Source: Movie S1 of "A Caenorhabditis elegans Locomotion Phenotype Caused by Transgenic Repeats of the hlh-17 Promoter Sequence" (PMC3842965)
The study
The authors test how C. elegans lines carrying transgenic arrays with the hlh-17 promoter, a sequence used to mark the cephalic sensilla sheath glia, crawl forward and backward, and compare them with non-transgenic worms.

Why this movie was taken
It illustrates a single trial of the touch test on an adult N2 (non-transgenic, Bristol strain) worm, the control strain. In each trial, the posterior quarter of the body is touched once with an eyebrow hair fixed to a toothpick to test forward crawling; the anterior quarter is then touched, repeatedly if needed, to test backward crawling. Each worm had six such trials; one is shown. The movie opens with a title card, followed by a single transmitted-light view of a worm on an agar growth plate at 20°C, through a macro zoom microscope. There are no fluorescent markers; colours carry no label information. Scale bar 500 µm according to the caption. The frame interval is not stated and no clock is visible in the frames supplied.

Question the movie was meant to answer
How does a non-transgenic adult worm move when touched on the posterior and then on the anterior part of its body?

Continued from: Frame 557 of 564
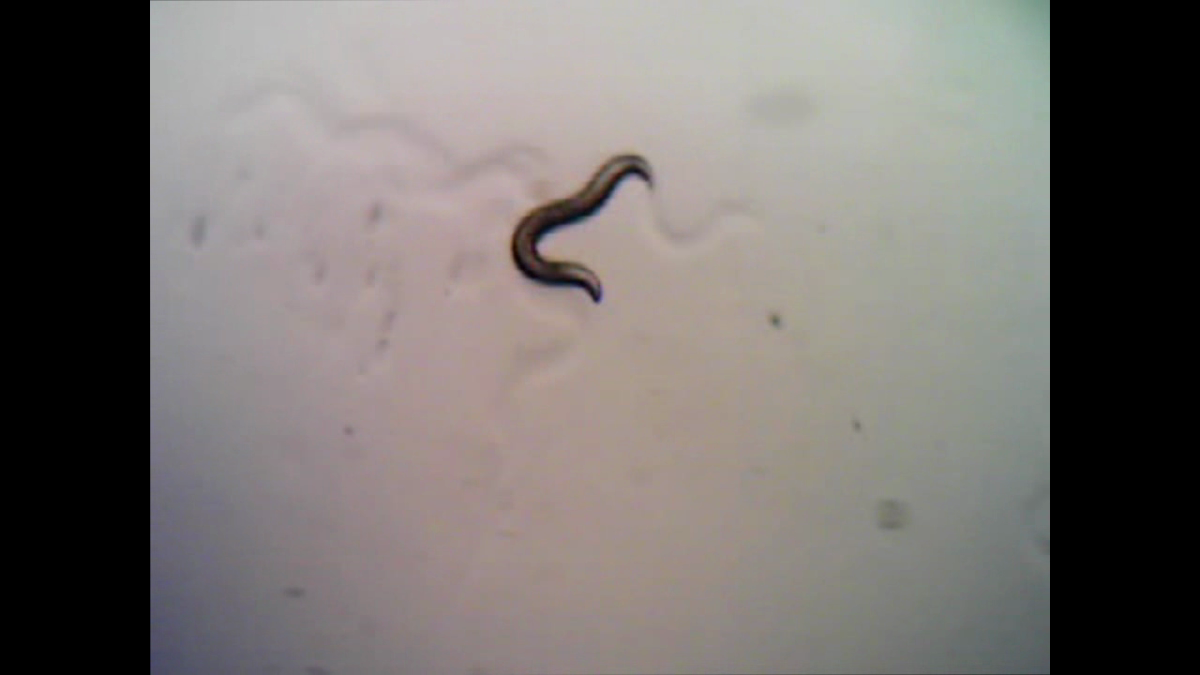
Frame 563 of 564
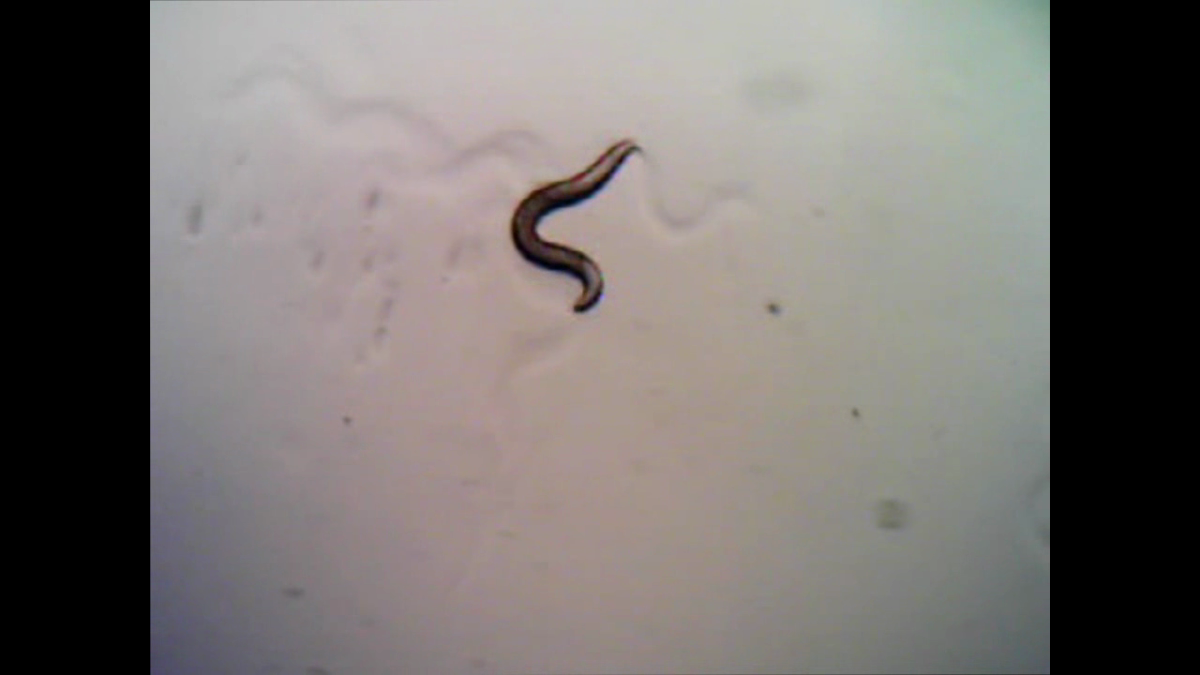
The worm keeps its forward wave going as the movie ends, with no probe in view. Measured against the agar specks, head and tail each advance about 0.08 mm, at least as fast per frame as before, while the large bend stays nearly fixed on the agar and the body slides through it. The turned head tip grows into a full opposite bend, probably through alternating SMD/RMD drive to head and neck muscle. The hind bend runs off the tail, which straightens and leaves its groove behind. One half-cycle has therefore entered at the head as another leaves at the tail, so AVB and B-type motor neurons probably remain active after PLM input has ended.

Across the trial, this N2 worm can drive waves in both directions. It reverses, unevenly, when the head region is touched and returns to forward crawling after a tail touch. The opening forward test remains ambiguous, because the worm was already crawling forward.

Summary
In C. elegans, touch receptor neurons bias competing command neurons. From other work, AVB and PVC drive B-type motor neurons forward, while AVA, AVD and AVE drive A-type motor neurons backward. Alternating dorsal and ventral muscle contraction then makes the travelling bends that push the worm over agar. The frame interval is unknown, so times are frame numbers.

The worm was already creeping forward when its track could first be followed (frames 151-179). Its pace roughly doubled for a short spell (166-178) after the probe overlapped its neck, then settled near 10 µm per frame to about frame 277, without reversal. The hair came into sharp focus on the neck at 288-291; a brief reversal of about 0.08 mm followed, then, after more head contacts, a longer one of about 0.24 mm (317-338). Further anterior touches gave uneven results: a stall, then renewed backing (339-375); backing, forward movement during contact, and backing again (375-428); near-standstill after the hair pressed on the midbody (429-443); then backing that strengthened (443-475). It went on reversing after the probe lifted (475-499). A tail touch at about 509-513 was followed by forward crawling at about 14 µm per frame, which continued at a lower pace to the end (563).

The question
The movie answers partly. Anterior contact was followed by tail-to-head waves and backward travel, most clearly in frames 317-338 and 443-499. However, many contacts were needed, some gave little movement or were accompanied by forward movement, and contact on both neck and nose leaves the responsible sensory neurons uncertain. The labelled forward test (151-291) shows competent forward crawling but no visible touch on the posterior body; its one faster spell followed an overlap near the head. The best posterior response comes later, after the test label has gone: a slowing reversal switched to forward crawling after a tail touch and kept going. One worm and one trial cannot give response reliability, and no transgenic worm is shown for comparison.

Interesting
1. Backward drive outlasted contact in frames 475-499, yet in 402-418 the worm moved forward while the hair was in focus across its head. Persistence may depend on touch strength, site or the AVA-AVB balance. The difference is clear; the cause is a guess. Calibrated touches at fixed sites, with AVA and AVB calcium imaging, would test it.

2. A reversal stopped when the hair pressed on the midbody, and the worm barely moved during repeated contact (429-443), then reversed strongly (443-499). This argues against lasting loss of sensitivity; the press may have interrupted the wave, or touches may have missed. Confidence is low to moderate. Timed, force-controlled touches or optogenetic activation of ALM/AVM would separate sensory fading from mechanical interruption.

3. Grip varied during backing: bends slipped by more than half the distance the body slid in frames 443-457, but by only about a fifth in 475-499. Wave shape or coordination may limit thrust, so a weak reversal need not mean weak command drive. I am moderately sure of the slip, but not its cause. Tracking body curvature and slip alongside A-type motor neuron activity, on agar of varied stiffness, would test this.

